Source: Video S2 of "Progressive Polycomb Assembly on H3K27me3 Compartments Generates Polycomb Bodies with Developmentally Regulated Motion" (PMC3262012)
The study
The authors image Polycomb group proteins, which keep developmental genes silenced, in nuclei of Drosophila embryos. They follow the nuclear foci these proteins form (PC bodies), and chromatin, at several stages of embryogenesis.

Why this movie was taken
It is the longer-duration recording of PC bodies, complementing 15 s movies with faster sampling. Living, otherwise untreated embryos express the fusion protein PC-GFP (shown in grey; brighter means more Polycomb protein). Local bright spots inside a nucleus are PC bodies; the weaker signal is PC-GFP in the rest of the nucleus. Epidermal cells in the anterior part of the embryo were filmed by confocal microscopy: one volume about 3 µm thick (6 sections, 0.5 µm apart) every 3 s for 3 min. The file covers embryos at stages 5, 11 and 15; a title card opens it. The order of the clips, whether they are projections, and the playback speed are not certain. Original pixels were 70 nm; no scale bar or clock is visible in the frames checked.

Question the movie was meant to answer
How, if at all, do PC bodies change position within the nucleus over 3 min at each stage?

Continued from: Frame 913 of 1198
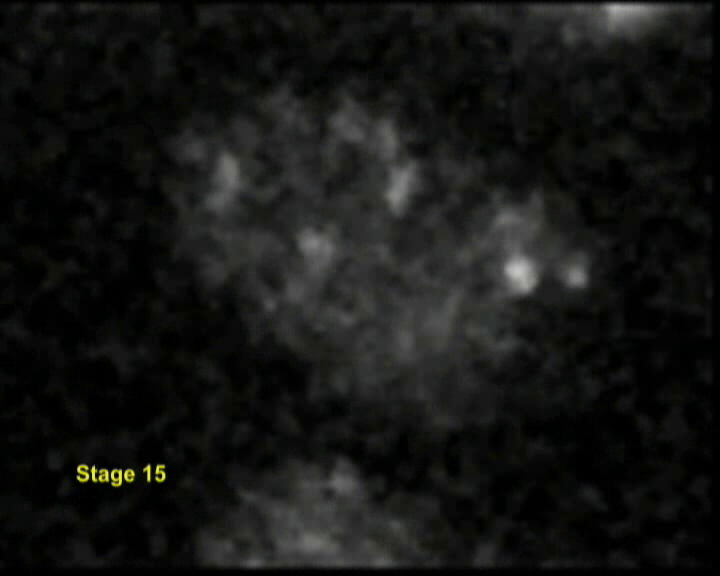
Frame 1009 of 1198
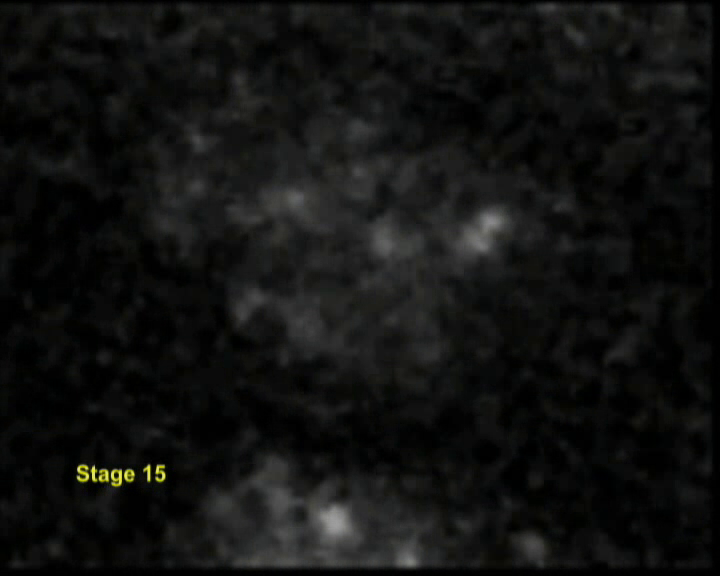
The stage 15 nucleus carries its main PC bodies along as it drifts, while their chromatin holds its arrangement well. The dominant body shifts by roughly a tenth of the nuclear length, but a weaker body in the broader half follows it. Their spacing varies by only about an eighth and ends slightly shorter. The neighbouring nucleus's body jumps and partly returns with them, so much of the displacement is shared. This is better support for tighter constraint than the faint central patch used before.

Within the dominant body, motion persists: it is compact at first, then becomes wedge-shaped, stretches obliquely and ends as two touching lobes. Linked Polycomb-bound segments probably shift against one another, although tilt could contribute. A fainter focus in the broader half resolves into two spots, then fades. A weak spot finally appears near where the lost central body lay, perhaps the same chromatin.

The tip spot blurs and disappears. The nucleus dims while its neighbour's body sharpens, so bleaching alone cannot explain the losses; depth change is likely.

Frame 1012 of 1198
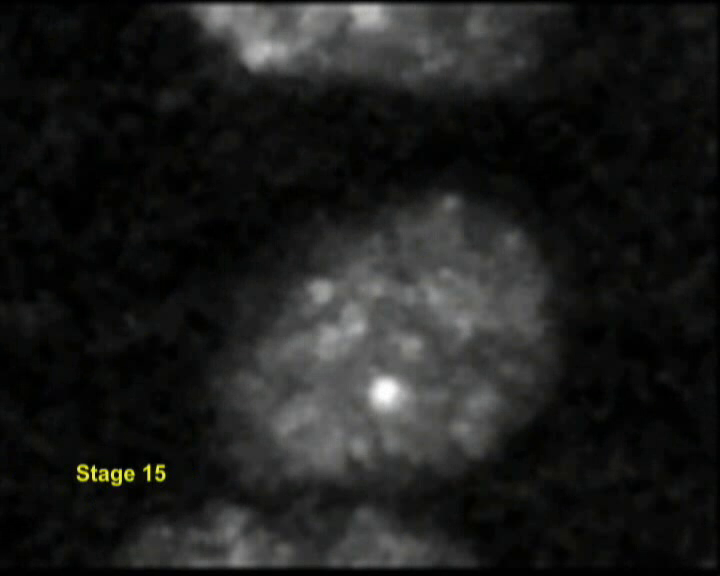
In this second stage 15 nucleus, one compact PC body again holds far more Polycomb than any other focus. The view has cut to different cells, so the previous nucleus did not brighten or reorganise, and display contrast may differ between clips. The dominant body lies inside the nucleus, roughly a quarter of its width from the nearest envelope, so attachment to the envelope is not needed to keep a strong body together here. Weaker foci form a loose group on the far side, probably smaller or less occupied Polycomb targets.

Just after the cut, the dominant body goes from teardrop-shaped to round, and its distance to the focus near the opposite edge changes by only about 5%. The other weak foci brighten, blur or fade, more likely through shifts in depth than Polycomb binding and release. This fits constrained chromatin, but so brief a view cannot test confinement.

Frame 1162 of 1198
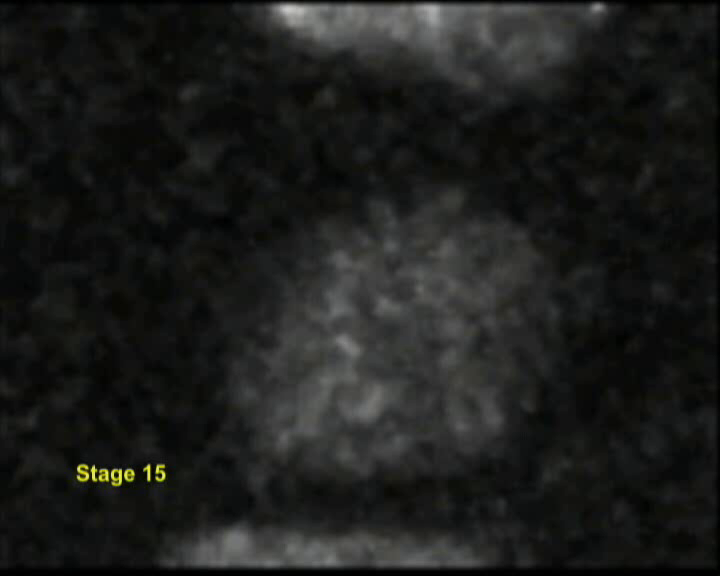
The second stage 15 nucleus also keeps its dominant PC body in one neighbourhood, although the body loses its compact form by the end. The nucleus and its neighbours drift one way, then back farther and fairly quickly, and the body goes with them; relative to its own nucleus it wanders only about a tenth of the nuclear length. While the loose group of weaker foci can be recognised, its distance from the body varies by only about a tenth, again suggesting tighter constraint than at stage 11. Later the nearest spot is about a third closer, but its identity is uncertain.

The body elongates, rounds up, dims, sharpens into a small spot, then fades to a faint crescent, so its Polycomb-bound segments probably still flex locally. Its nucleoplasm dims as well while the neighbouring nuclei stay brighter, so a shift in depth, plus some bleaching, explains the fading better than Polycomb release, though partial loosening of the body cannot be excluded.

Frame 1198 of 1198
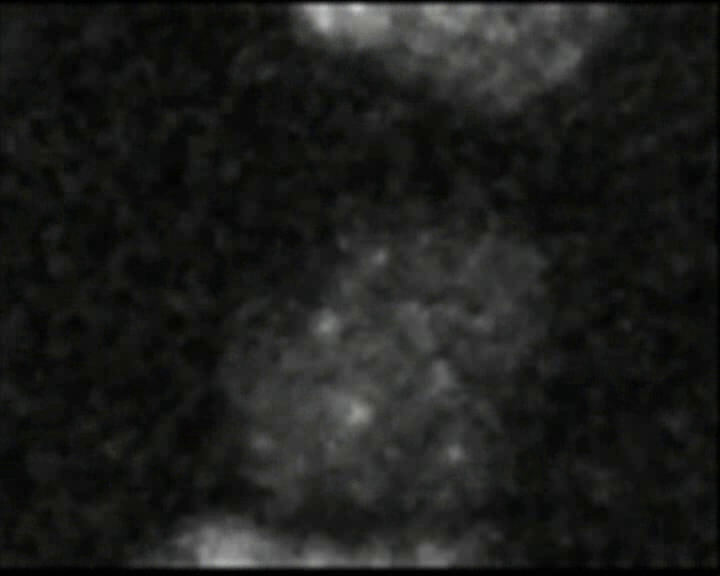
The second stage 15 nucleus ends with its dominant PC body still in its own neighbourhood and compact again. The faint crescent sharpens into a small spot, spreads, then regathers, so the loss of compact form in my last note was temporary. Recovery in place favours a depth shift or flexing of linked Polycomb-bound segments over dissolution.

The body moves one way and then partly back by about a tenth of the nuclear length, but the neighbouring nuclei move similarly, so most of this is shared drift. A second body sharpens near the indented side of the envelope. Once clear, it keeps its spacing from the dominant body to within about a tenth, but for only about 10 s, which is too brief to show constraint.

Taken together, these clips suggest that PC bodies wander and reshape at every stage but move less relative to each other by stage 15. Over 15 s, the spacing of the pairs that could be followed typically changed by about 6–8% of the nuclear length at late stage 5 and stage 11, and by about 2–4% in the two stage 15 nuclei. With so few nuclei, uncertain identities and depth changes, that trend needs three-dimensional tracking of many bodies.

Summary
Polycomb binds H3K27me3 on target chromatin and, where many molecules gather, forms PC bodies within a weaker nucleoplasmic pool. Molecules exchange quickly (other work), so a body's movement mostly reports its chromatin. The clips show different nuclei at each stage. Each of the six clips lasts about 190 frames and holds about 60 volumes, so one frame is close to 1 s.

At early stage 5 (from frame 58), Polycomb was mostly dispersed, with two or three unstable enrichments of which one lasted. At late stage 5 (frames 250–436), two bodies persisted, swinging and changing spacing while the nucleus drifted, deformed and turned slightly. At stage 11 (frames 439–625), a complex body flexed and swung by tens of degrees but stayed in one region, while a satellite repeatedly approached and withdrew. In another stage 11 nucleus (frames 631–817), bodies approached and separated repeatedly, and two joined for about 15–20 s. At stage 15 (frames 820–1198), dominant bodies reshaped yet kept their neighbourhoods. Tethered chromatin, probably more constrained by stage 15, would explain this; raised display gain, bleaching and depth shifts prevent comparing Polycomb amounts.

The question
Partly answered. PC bodies move at every stage, wandering without steady direction, typically about a tenth of the nuclear length in 3 min. At late stage 5, body spacing fluctuates by a fifth or more and the line between bodies swings by about 20°, mostly inside the nucleus (frames 250–436). At stage 11, close pairs change spacing by 40–60% or more; one pair meets, looks like a single body for about 15–20 s and separates at a new angle (frames 783–805), a probable kiss, though overlap in depth is not excluded. Percentages favour close pairs, so a fairer comparison is distance: over 15 s, spacing typically changed by about 6–8% of the nuclear length at late stage 5 and stage 11, but by only about 2–4% at stage 15 (frames 913–1009, 1012–1105). Motion therefore appears more confined by stage 15, with no clear difference between late stage 5 and stage 11: few nuclei, uncertain identities and depth changes limit this.

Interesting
1. One stage 11 body stayed beside the envelope while others moved (frames 631–817). Its chromatin may be anchored to the lamina. Confidence is moderate for the position, low for the cause. Test: track it in 3D with a lamin marker, then deplete lamin.

2. Bodies kept stretching, splitting into lobes and recompacting at stage 15, although their spacing was comparatively steady (frames 913–1198). Linked segments may stay flexible inside a constrained nucleus, so local and long-range mobility may be controlled separately. In other work, large Polycomb foci in embryo heads consist of several PRC1 nanoglobules moving rapidly relative to one another [PMC13338358]. Confidence is moderate for flexing, low for separate control, because depth shifts mimic reshaping. Test: label two loci within one body, image faster in 3D, and compare embryos lacking the PRC1 subunit Polyhomeotic.

3. In the late stage 5 nucleus the line between the two main bodies swung by about 20° more than once, while the outline turned by less than 10° (frames 250–436). Chromatin may be stirred inside a deforming nucleus, altering encounters between Polycomb targets, and not only carried by rotation. Confidence is moderate for the mismatch, since tilt in depth could add to it, and low for a cytoskeletal cause. Test: label the envelope and microtubules, depolymerise microtubules acutely or remove Kugelkern, and measure body motion relative to the nucleus.

